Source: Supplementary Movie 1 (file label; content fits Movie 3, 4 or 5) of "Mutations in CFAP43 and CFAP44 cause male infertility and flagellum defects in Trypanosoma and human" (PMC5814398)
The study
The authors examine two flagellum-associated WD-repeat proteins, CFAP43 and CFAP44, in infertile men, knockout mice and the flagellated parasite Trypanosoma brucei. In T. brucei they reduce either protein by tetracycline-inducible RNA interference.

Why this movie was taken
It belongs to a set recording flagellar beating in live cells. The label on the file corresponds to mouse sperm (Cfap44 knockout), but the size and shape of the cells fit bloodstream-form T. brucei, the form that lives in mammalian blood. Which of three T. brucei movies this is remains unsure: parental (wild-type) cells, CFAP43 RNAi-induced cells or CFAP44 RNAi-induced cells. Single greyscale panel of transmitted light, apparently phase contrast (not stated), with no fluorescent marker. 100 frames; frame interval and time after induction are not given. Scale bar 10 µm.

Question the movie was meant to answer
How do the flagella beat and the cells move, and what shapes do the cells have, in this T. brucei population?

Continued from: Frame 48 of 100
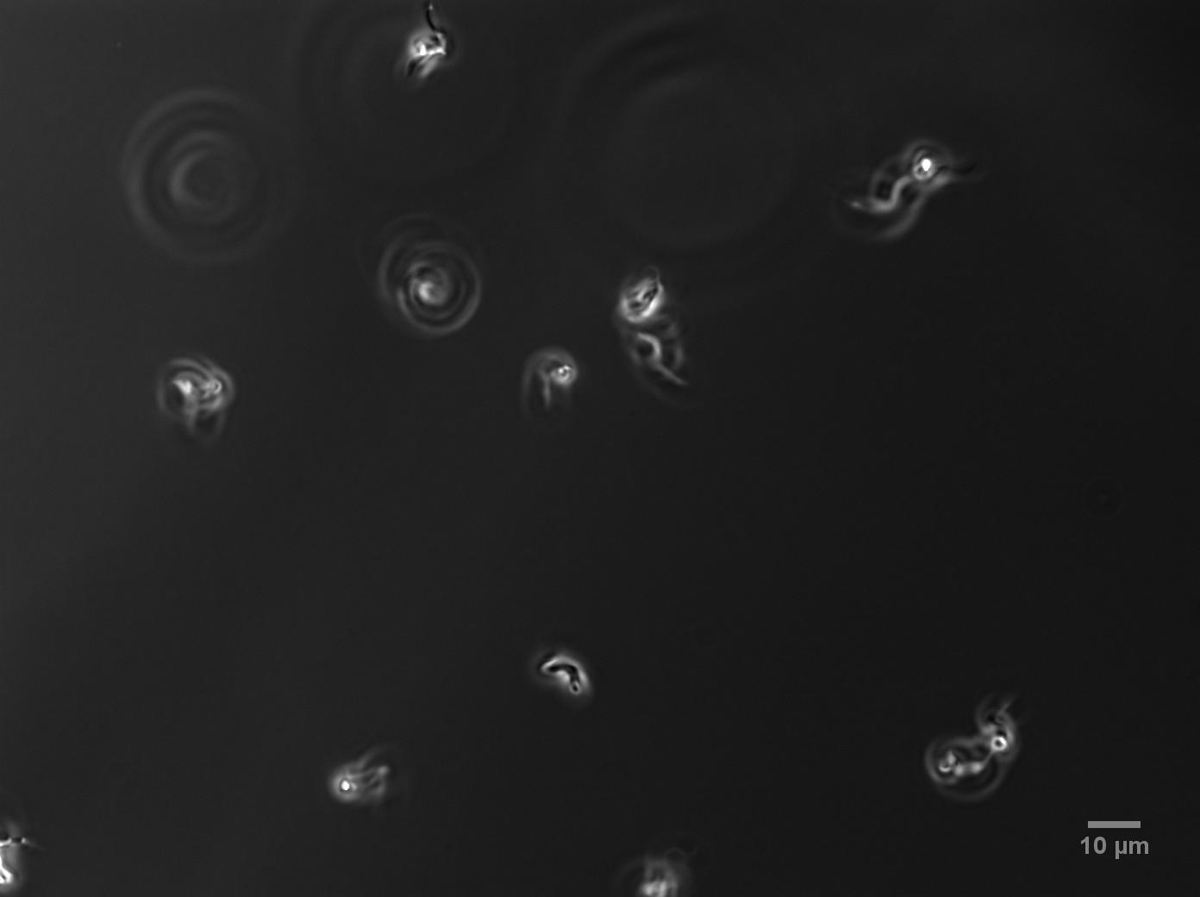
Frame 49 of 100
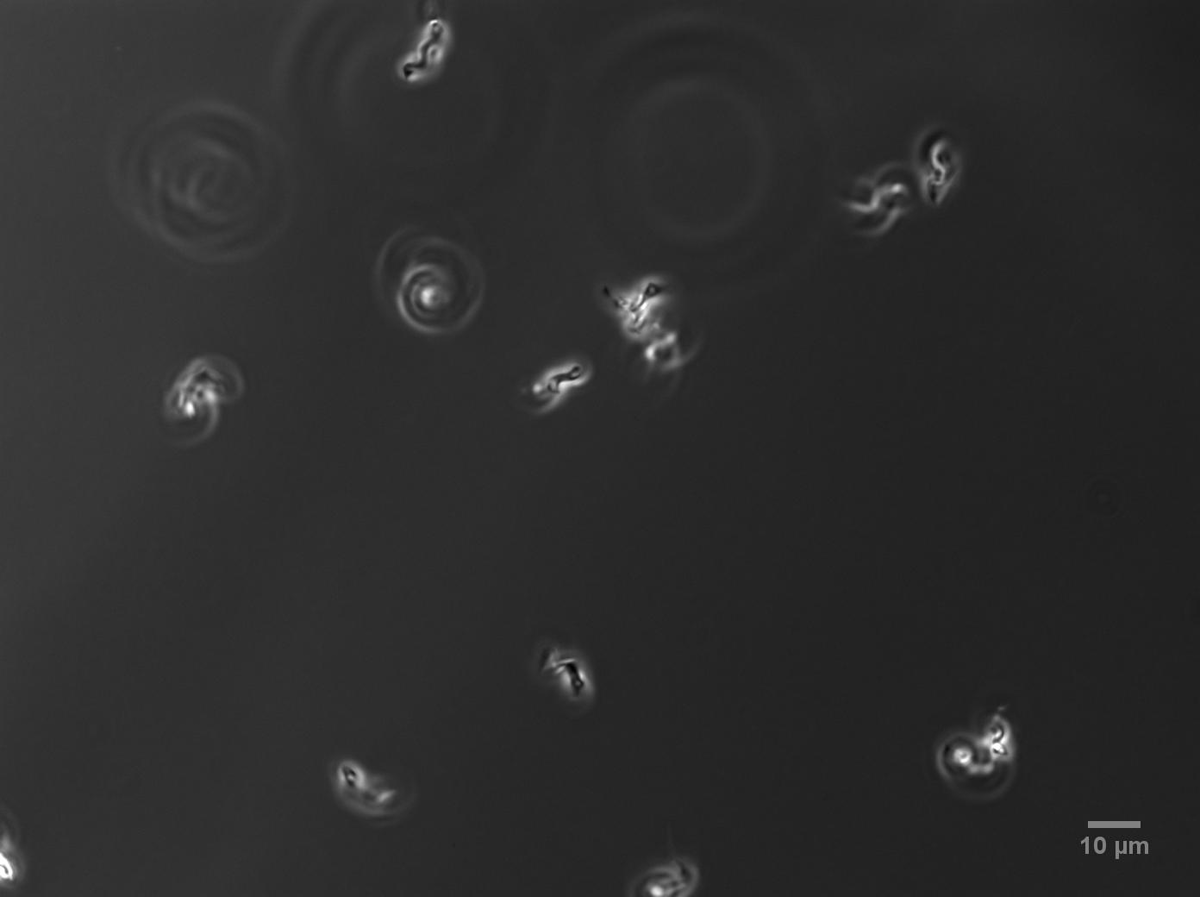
The cells keep rolling and bending in place, and the two that met at the upper right now lie apart. The rounded partner tips out of its near end-on view into an S-bent body, leaving a gap of about 2 µm from the wavy cell, whose shape and position barely change. Each has its own elongated body and its own bend, so this pair was two cells meeting, not one undivided cell. Their contact was probably loose tangling or weak sticking, although a thin out-of-focus link could remain and they may touch again.

The compact mass spreads two narrow ends into a V, probably anterior ends pulling in different directions, while the short, curved cell folds up against it. Closer contact makes attachment a little more likely, but overlap in depth is possible. Elsewhere, the cell just beside the mass and the one at the top edge swing from end-on or bunched views into elongated profiles with little travel. The lower-right pair stays joined.

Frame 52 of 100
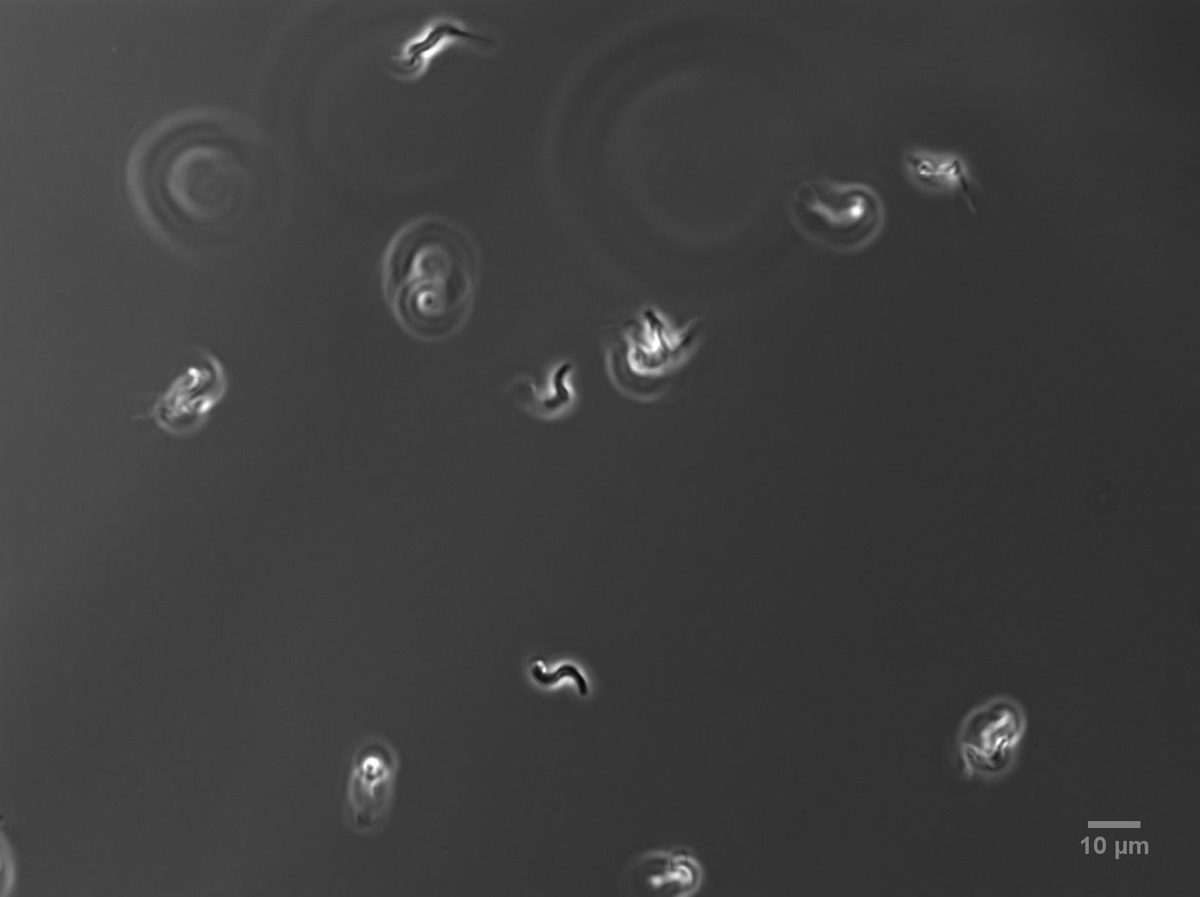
The two cells that met at the upper right now separate clearly, showing that their contact was reversible. The wavy partner moves about 7 µm away while slipping out of focus; the other bends and rolls nearly in place, ending with a thin tip extended. The gap grows from about 2 µm to roughly 8 µm with no visible link, supporting temporary tangling or weak sticking over incomplete division. Swimming probably contributed to the parting, though flow at its depth could have helped.

The short, curved cell and the compact mass do the opposite: they close up and shift together by about 5 µm, then splay several thin ends from one cluster. Attachment is now more plausible, and collision may be enlarging this mass, but overlap in depth remains possible.

Elsewhere the flagella mainly reorient the cells. The top-edge cell swings its thin end, probably anterior, through nearly a right angle, and the formerly S-shaped cell stretches, then contracts into a tight wave almost on the spot. The lower-right pair stays joined.

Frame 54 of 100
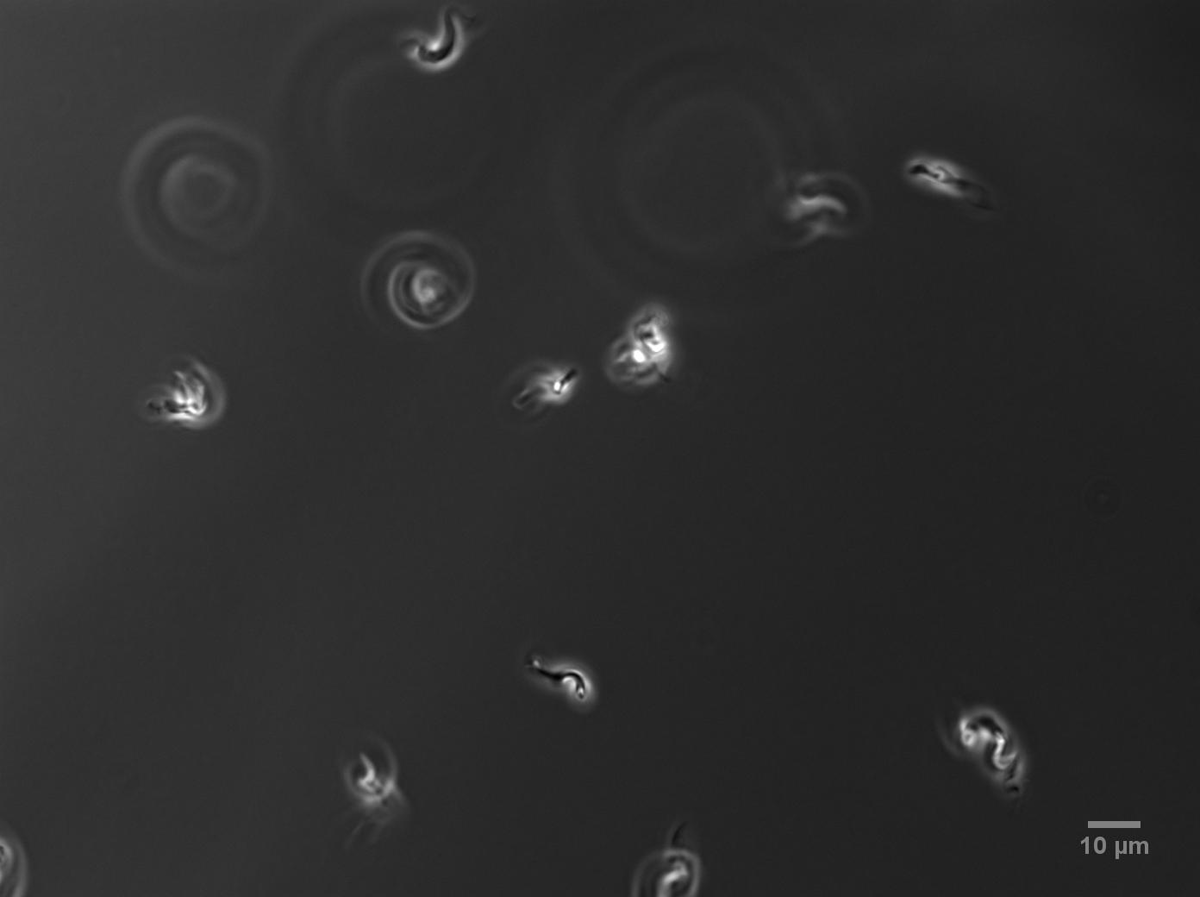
The flagella keep reshaping the cells almost on the spot, and the two ends of one cell bend differently. The formerly S-shaped cell loses its tight wave: its thin end, probably anterior, straightens and stretches out while its thicker end curls into a hook, with only about 1 µm of travel. Bends passing from tip toward base would leave this pattern, but three snapshots cannot exclude the reverse. The cell at the bottom edge swings its thin end through roughly a quarter turn, so the beat reorients cells strongly.

The cells that met at the upper right drift further apart, to a gap of about 11 µm, again favouring a temporary contact. By contrast, the compact mass fans out several ends, then folds into two lobes, and the short, curved cell can no longer be told apart from it, as adhesion or overlap would produce. The lower-right pair opens from a bunch to about 17 µm without parting. Counting flagella from the splayed ends remains unsafe, since fast beating may blur one flagellum into several lines.

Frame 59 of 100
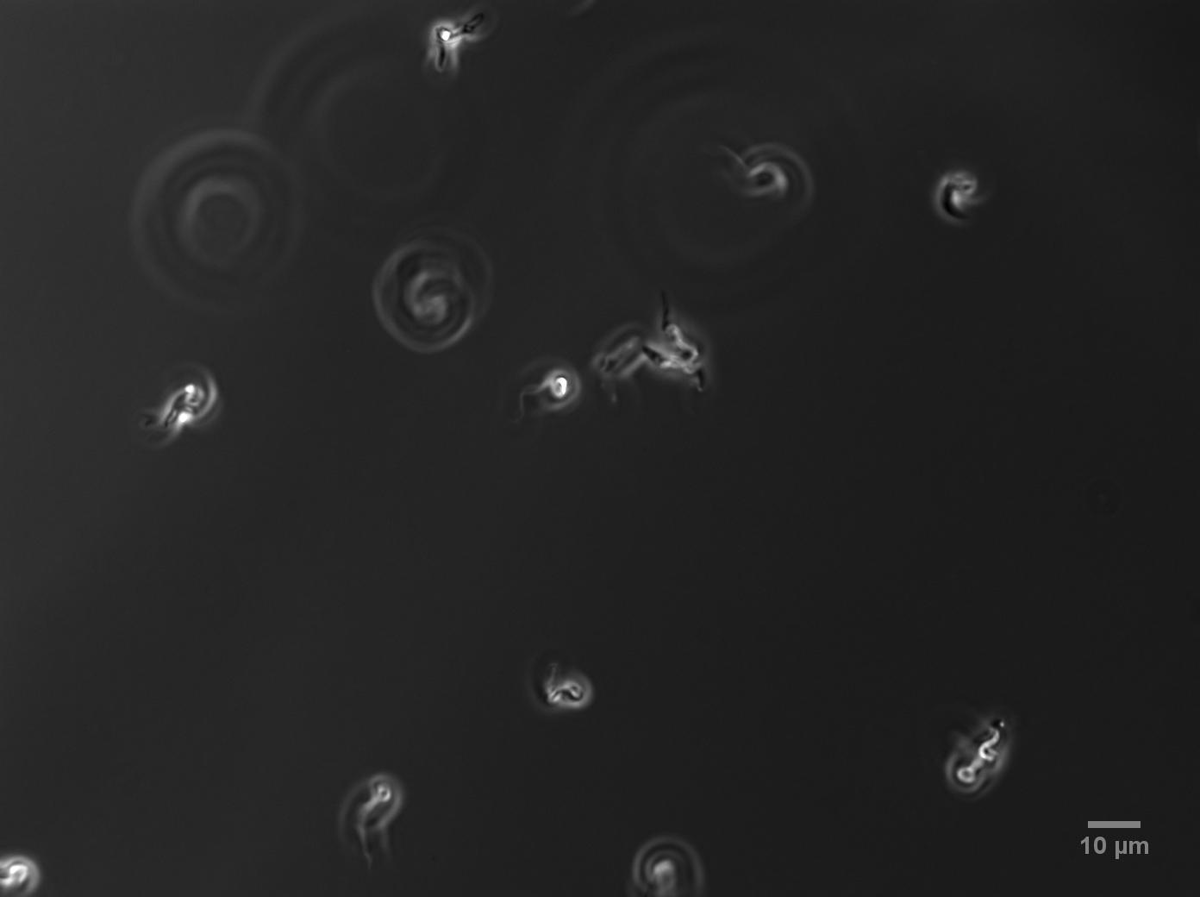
The wavy cell that had left its partner at the upper right is swimming flagellum-first: it travels about 11 µm steadily, and its thin end, probably the anterior flagellar tip, points along its path as it goes. The gap widens to over 25 µm, against the few-micrometre drift shared by its former partner and several other cells, though flow may differ at its depth. Being pulled tip-first fits tip-to-base waves, the normal forward beat of this parasite (PMC3499580), although the waves themselves are not resolved. Most other flagella mainly bend and roll their cells in place.

The short, curved cell and the compact mass become two separable bodies again, so the closing-up seen earlier was largely overlap or loose contact, not firm merging. The single cluster stretches out, then splits into a small rounded profile with a gap beside the mass, which ends as an elongated body still touching or overlapping the core. That core throws out several thin ends and remains unresolved.

The lower-right pair briefly draws out until its two bodies meet at a narrow waist, with a thin end projecting from each far end, then bunches and stretches without parting. Joined inner ends and opposed flagella are the layout of bloodstream-form daughters just before abscission, which stay linked at or near their posterior ends (PMC4159584). Cells stuck end to end could look alike.

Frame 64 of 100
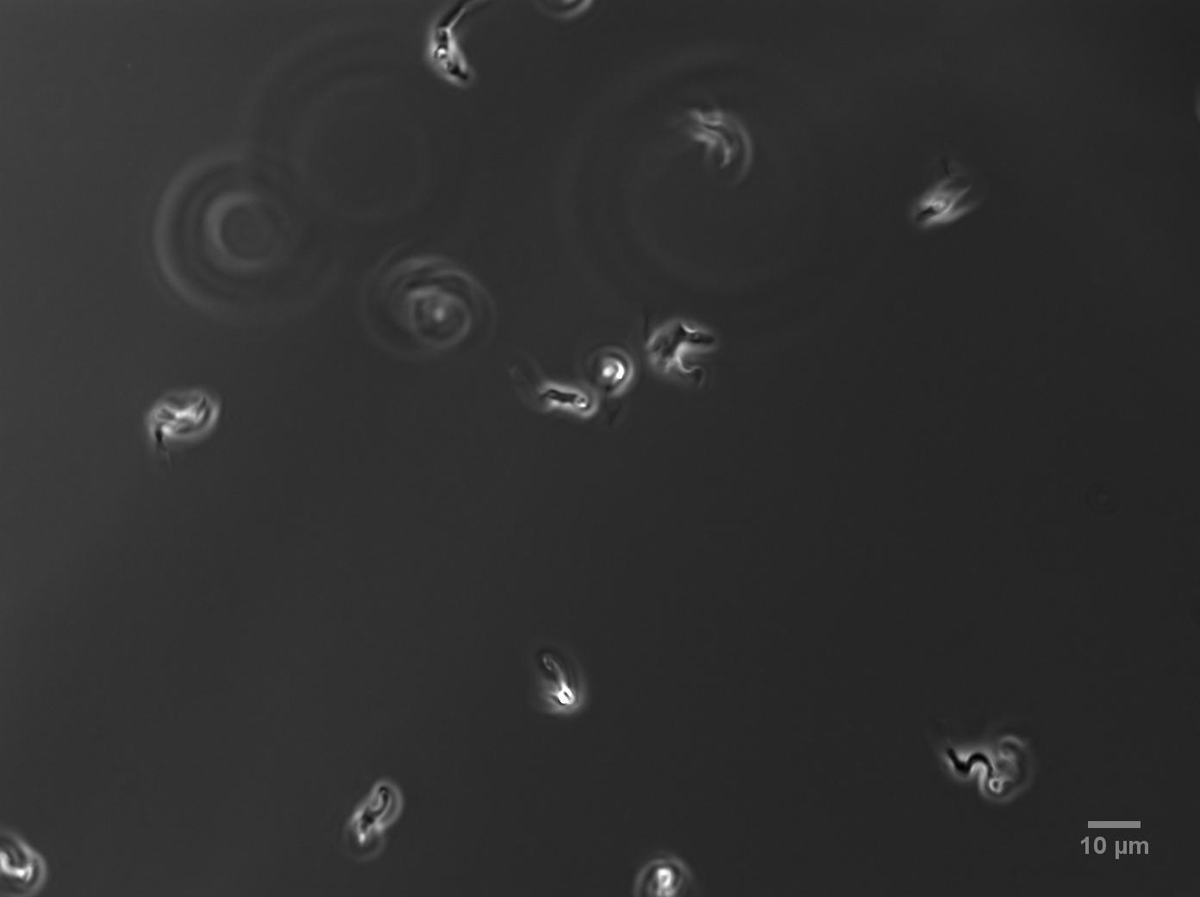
The short, curved cell comes free of the compact mass, so it was a neighbour touching or overlapping the core and not an undivided part of it. It pulls clear, comes close again while bending, and ends as a nearly end-on profile with a gap of about 2 µm, now almost against the next cell along. The core, seen without it, balls up tightly and then fans out about three thin ends. The core therefore has several mobile parts of its own, as two adhering cells or one cell with extra flagella would show.

The wavy cell at the upper right keeps swimming steadily away, covering another 11 µm or so while its former partner shifts only about 2–3 µm, so one flagellum sustains directed thrust.

The lower-right pair bunches, then opens to about 17 µm, with one wavy part beside a looped one. Such different bends suggest separately driven flagella, but the join persists and its cause remains open.

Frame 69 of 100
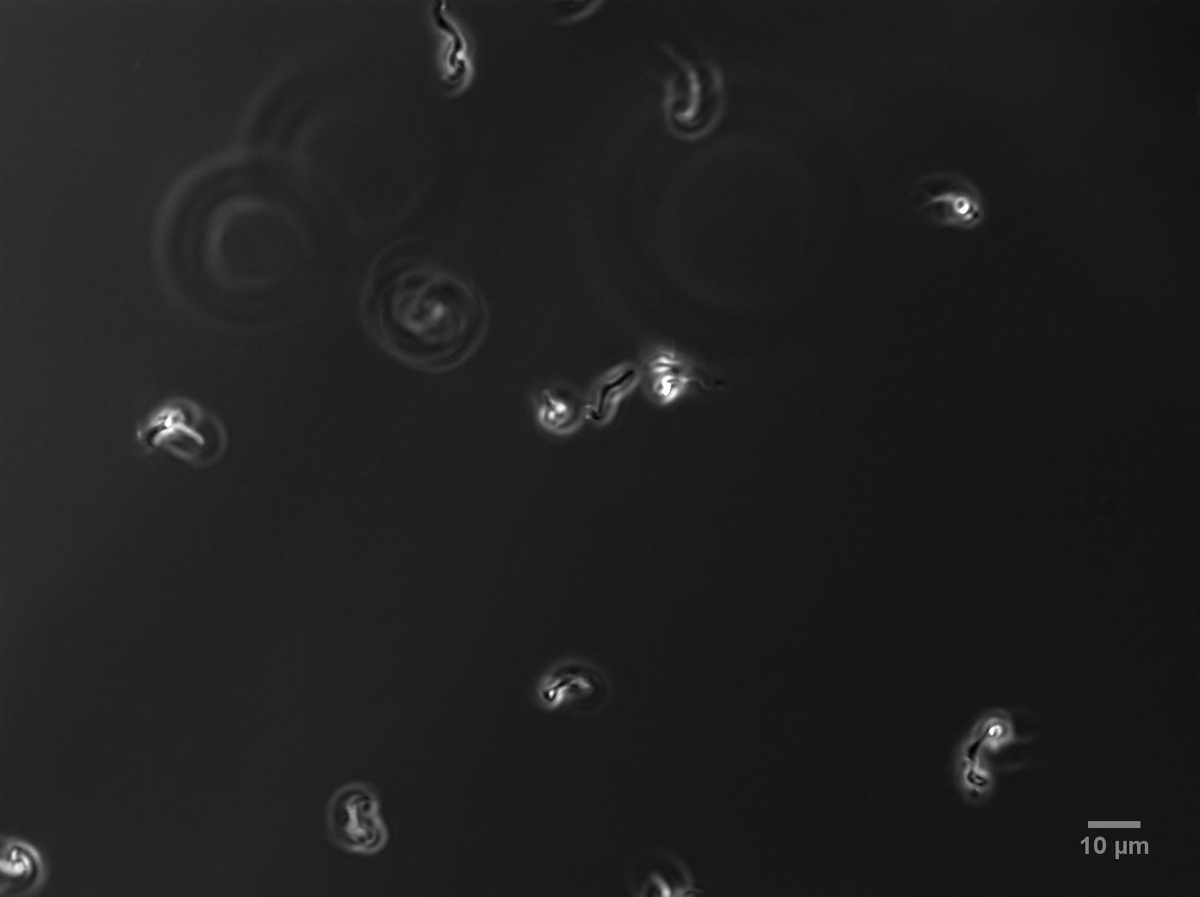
The one clear swimmer turns without stopping. The wavy cell from the upper right covers about 8 µm, bunches up near the middle of the stretch, then re-extends with its thin end, probably the flagellar tip, pointing along a new course closer to straight toward the top edge. Its advance falls from roughly 2.3 to 1.5 µm per frame during the turn, though motion in depth is hidden. The flagellum probably redirected its pull by bending the front of the cell or through a few altered beats; a long tumble is not seen.

Most other flagella still roll and bend the cells in place. The short, curved cell touches or overlaps the compact mass, separates, then reaches toward its other neighbour. Contacts that come and go this quickly argue against firm adhesion. The mass spreads into several arms, folds to two, then balls up with one thin filament, probably a flagellar tip, protruding.

The lower-right pair swings through roughly a quarter turn. It briefly shows a wavy body beside a near end-on one, strengthening the case for two cell bodies, but not showing whether they are stuck together or incompletely divided. The formerly S-shaped cell holds a V for two frames, then bends nearer its thin end; too few phases separate a new tip bend from a moving one.

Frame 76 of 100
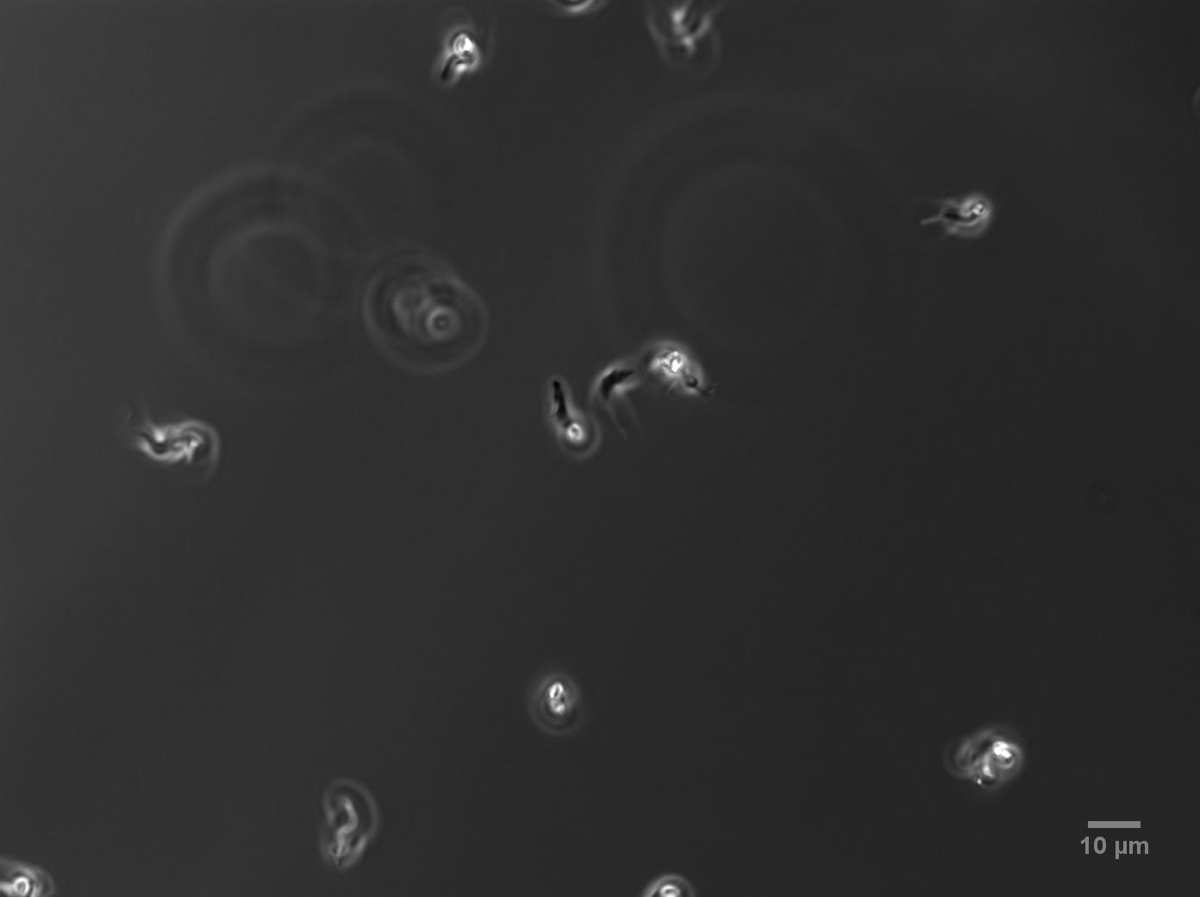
The wavy swimmer that left the upper-right pair regains its earlier pace on its new course, travelling about 14 µm, roughly 2 µm per frame, toward the top edge while bending between straight and arched forms. Its thin end still points ahead in the early frames of the stretch, so the flagellum leads before and after the turn and no backward run is seen. Its flagellum can sustain propulsion, whereas its former partner shifts only about 3 µm.

Most other cells still bend and roll almost in place. The formerly S-shaped cell straightens, then tips into a compact, probably end-on view that lasts for several frames.

The short, curved cell reaches toward one neighbour, briefly appears continuous with the compact mass, then shows a gap again, with a thin, faint end trailing, probably its flagellar tip. This again favours passing contact or overlap. The mass rounds up and splays repeatedly, while the lower-right pair folds from its elongated form into a ball without parting. That flexible join still fits adhesion or incomplete division.

